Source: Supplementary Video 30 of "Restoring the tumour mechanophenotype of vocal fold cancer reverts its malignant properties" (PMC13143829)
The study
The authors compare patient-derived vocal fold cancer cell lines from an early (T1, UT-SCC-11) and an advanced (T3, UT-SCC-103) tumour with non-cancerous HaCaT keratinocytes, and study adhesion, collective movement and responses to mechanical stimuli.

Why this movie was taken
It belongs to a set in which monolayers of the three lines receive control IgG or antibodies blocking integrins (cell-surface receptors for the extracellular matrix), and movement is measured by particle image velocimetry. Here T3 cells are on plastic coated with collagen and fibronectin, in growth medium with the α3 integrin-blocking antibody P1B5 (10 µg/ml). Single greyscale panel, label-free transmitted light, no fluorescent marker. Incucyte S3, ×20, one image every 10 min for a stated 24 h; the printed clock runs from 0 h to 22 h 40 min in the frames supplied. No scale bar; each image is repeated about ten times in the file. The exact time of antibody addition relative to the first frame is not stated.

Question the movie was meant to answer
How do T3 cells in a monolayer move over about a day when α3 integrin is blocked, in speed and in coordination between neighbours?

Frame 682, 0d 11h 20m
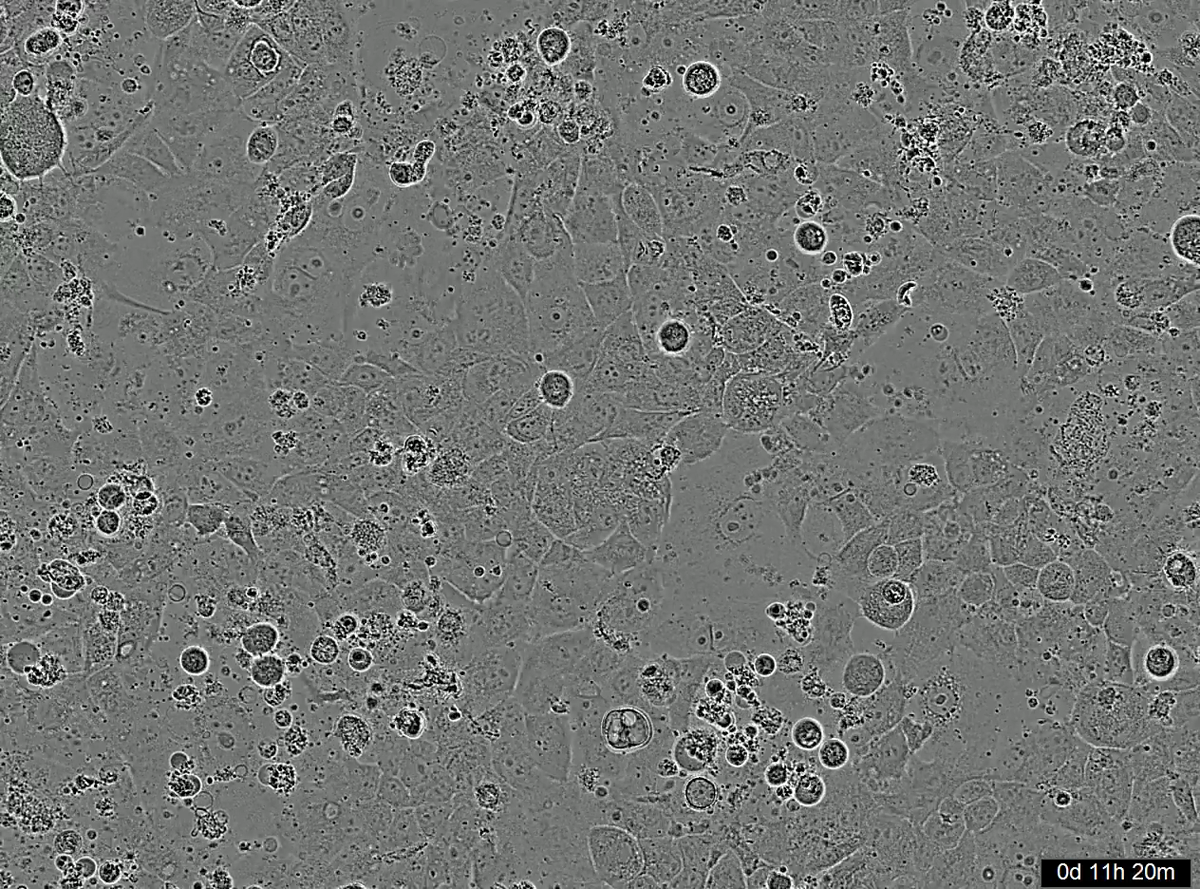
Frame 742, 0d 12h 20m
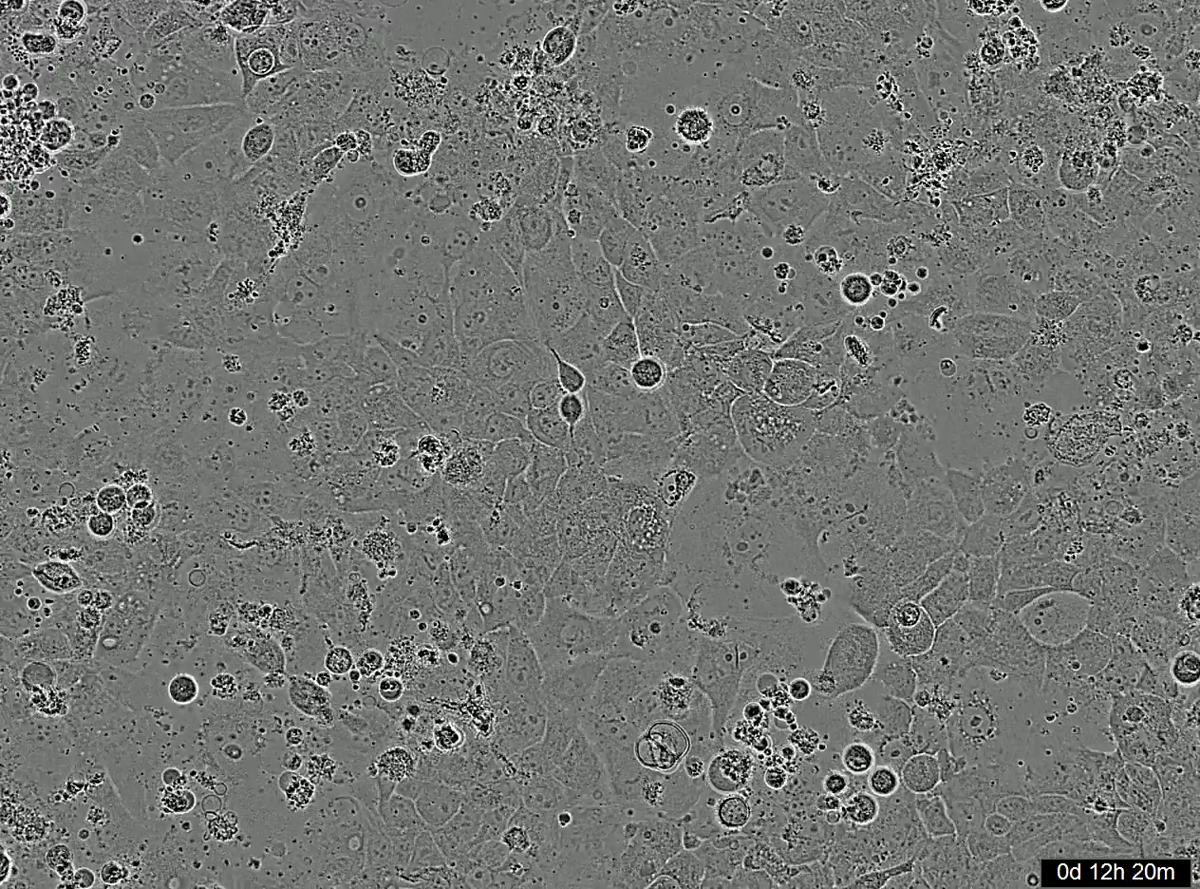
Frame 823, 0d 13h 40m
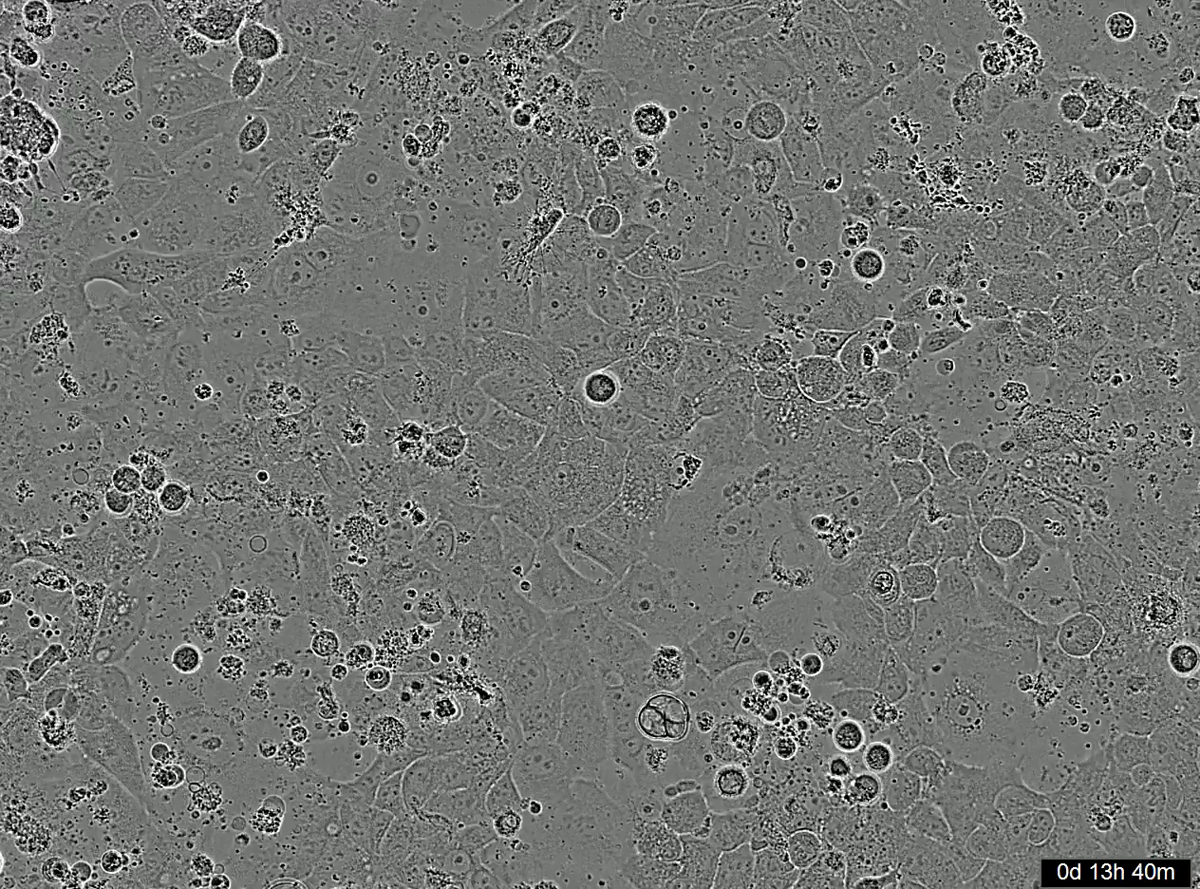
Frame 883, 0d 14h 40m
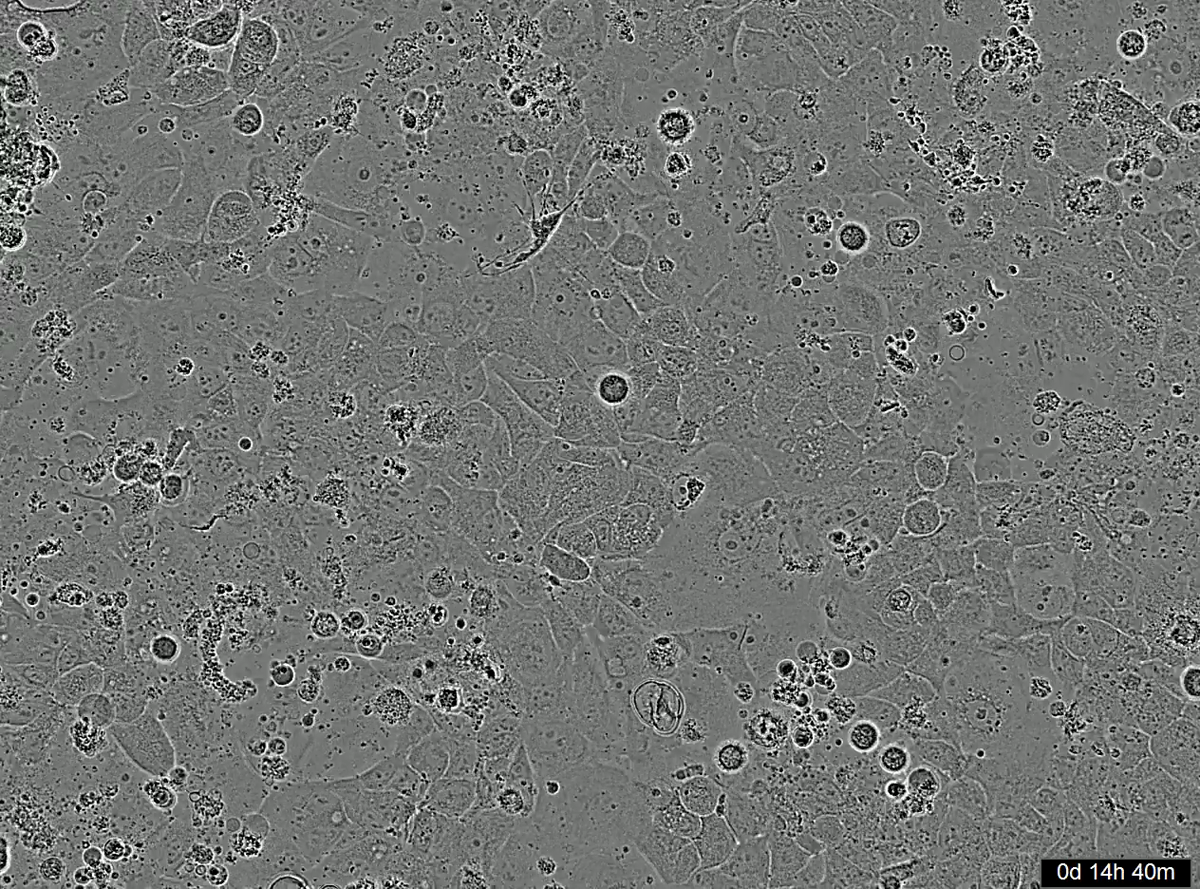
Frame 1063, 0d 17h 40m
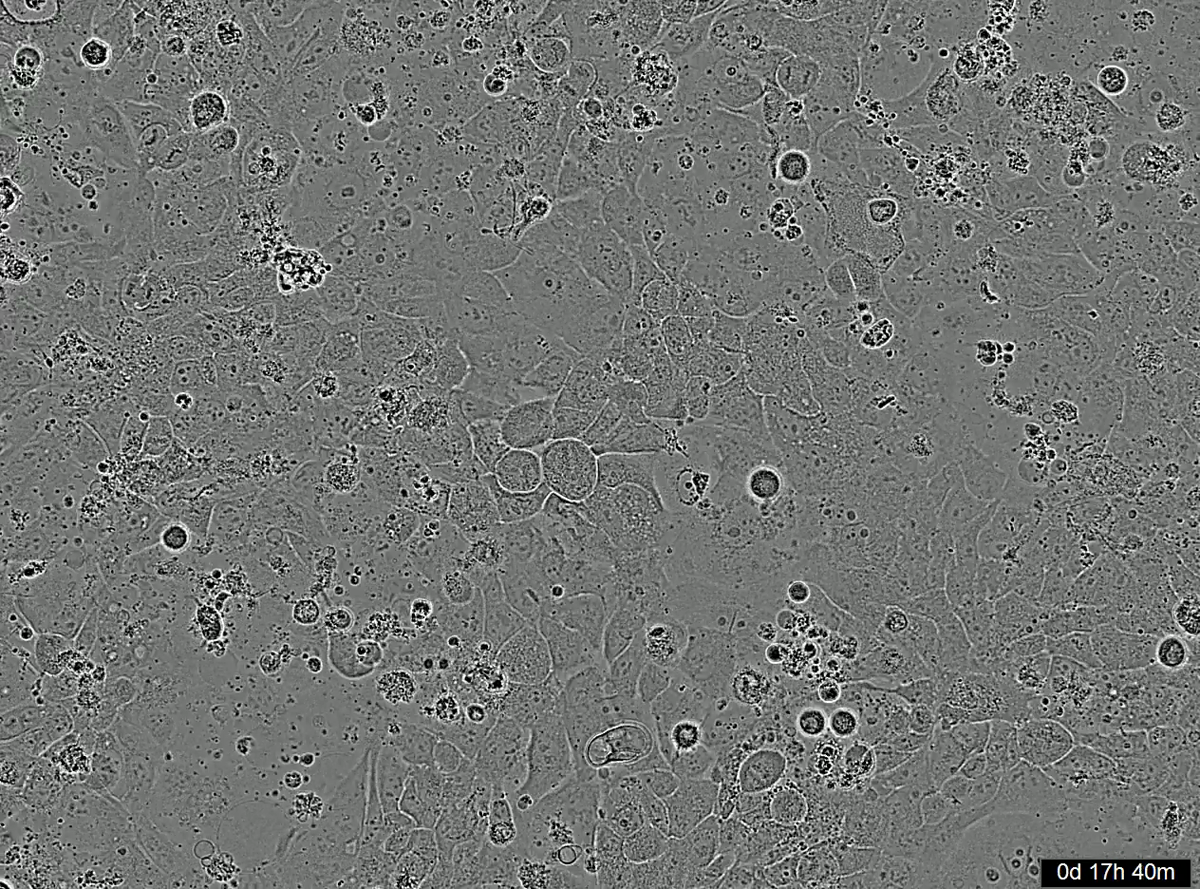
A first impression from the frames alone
A long-lived clump of rounded cells disappears while spread cells draw in around it. Seen: refractile spheres sit together here from at least about 6h (group of four at 12h 20–13h 40 min). From 14h 50 min a flat cell becomes visible beneath or beside them. By 15h 30–16h 10 min angular and tapered cells are wrapped among granules, and by 17h 30 min no intact sphere remains at the site. Inference: either living carcinoma cells dismantle and engulf the clump (efferocytosis by non-professional phagocytes), or some spheres respread after many hours of rounding. The second reading would weaken my use of long rounding as a sign of lost viability. The notes do not describe this.

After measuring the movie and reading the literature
A long-rounded cancer cell flattens and spreads again
In a dense culture of advanced vocal fold cancer cells, a clump of four ball-shaped cells is lost within about two hours; one of the four, round for more than six hours, clearly flattens into a living spread cell, and what happened to the other three cannot be told.

Label-free images cannot test viability or engulfment directly, so what follows rests on shape and continuity.

The clump and its loss are real. Four ball-shaped cells lie beside granular debris until about 14h00; none remains as a sphere at 15h40. A neighbouring free sphere stays sharp, so focus is not the cause. The first reader's 'from 6h' needs correction: there are three spheres then, and membership changes.

One of the four is resolved, and it respreads. At 7h20-8h10 it is a tapered spread cell; it rounds by 8h40, stays round until 15h00, then turns polygonal, teardrop-shaped and triangular by 15h50, with outlined area rising from about 620 to 1000 px. Nothing covers it. It crosses another sphere at 10h20-12h30; the identities could swap, but both were round throughout. Its circularity hardly changes and its outline was noisy while round, so the shape sequence is the evidence.

Three of the four are unresolved. One is lost after overlapping a partner, one fades as a flat cell occupies the site, and one vanishes between two images with no loose sphere nearby. Spreading, engulfment, or drift out of focus remain possible. Nested outlines alone do not prove engulfment: two of these spheres overlap for two hours and separate intact. Granules stay for hours, so the site is not cleared.

Respreading is not peculiar to this clump or to alpha3 block, but it is the minority of what the census shows. Among 33 selected long tracks here, two other spheres clearly spread, one of them with a well-supported rounding time of about 4 h. In IgG it was 3 of 26 and in anti-alpha6 1 of 11. Most other tracks ended by jumps, stacking or breakage, so these are occurrences, not rates, and the durations are the tracker's. Two of two other T3 movies scored contain the behaviour; T1 and normal cells were not scored.

The paper neither mentions nor plots this in the text or in Fig. 3 and Extended Data Fig. 4. The biology is known: viable floating cells of adherent cancer lines reattach, also in IncuCyte movies (PMC8124513). What remains new is one cell line and one followed cell. The use is a caution: in these T3 movies, hours of rounding need not mean death, and loss of a sphere need not mean clearance. Cause and trigger are untested.

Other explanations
1. Engulfment of an intact sphere by neighbours (efferocytosis or entosis), about 25% for at least one of A, B, C; untested for lack of labels. For: B and A overlap as nested circles before B is lost; a flat cell arrives at 14h40-15h00; later angular cells carry granules and a bright vacuole-like spot at 17h00-17h10; in IgG a cell appears to wrap a sphere (tracks 5 and 7). Against: D is not enclosed; debris remains; nested circles can be stacking, since C and D overlap at 10h20-12h30 and separate intact, and a sphere seemingly inside a dividing cell at 4h10-4h50 is again a separate body from 5h00.
2. Floating off or drifting, about 20% for A. Many long tracks end by jumps of tens of pixels. Against: no free sphere appears near A at 15h40, though it could leave focus. Excluded for D.
3. Fragmentation, under 10% for any sphere. It is recognisable here: an IgG sphere tracked 8.8 h breaks into blebs (track 10). No such burst at the clump.
4. Mitotic rounding: unlikely for D's last rounding (over 6 h, no paired daughters at exit). The bilobed body at 7h10-7h20 could be a division or stacking.
5. Focus or compression artefact: rejected.

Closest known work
PMC8124513 (opened in passages): adherent cancer lines (HeLa, SW620, C33a) keep viable floating round cells that reattach; IncuCyte time-lapse showed floating cells arising at or shortly after division and suddenly settling. Same: living round cells reattaching in adherent carcinoma culture. What is left as new: another line (UT-SCC-103), and one cell followed through spread, round for 6 h, and spread again inside a debris clump.
PMC5505699 (opened in passages): mitotic entosis; bears on the engulfment rival and nested circles, not on respreading.
PMC10165398 (not opened, abstract): interphase cells round after partial loss of adhesion.
PMC6535219 (not opened, abstract): anoikis resistance in head and neck squamous line CAL27.
PMC6170572 (not opened, abstract): anastasis; no death marker here to support it.

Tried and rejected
Sphere census as a fate count: 33 selected long tracks here, 26 in IgG, 11 in anti-alpha6. Many ended through jumps, stacking or threshold changes, so no respreading rate and no comparison between antibodies is claimed. First close-ups of two main-movie spheres had x and y swapped and one IgG close-up was mis-centred; redone in checks. Circularity of D was uninformative. The number of spheres falls from 55 to 27 but respreading, death and drift cannot be separated in it. A batch census of five other movies did not finish; IgG and anti-alpha6 were then run singly.

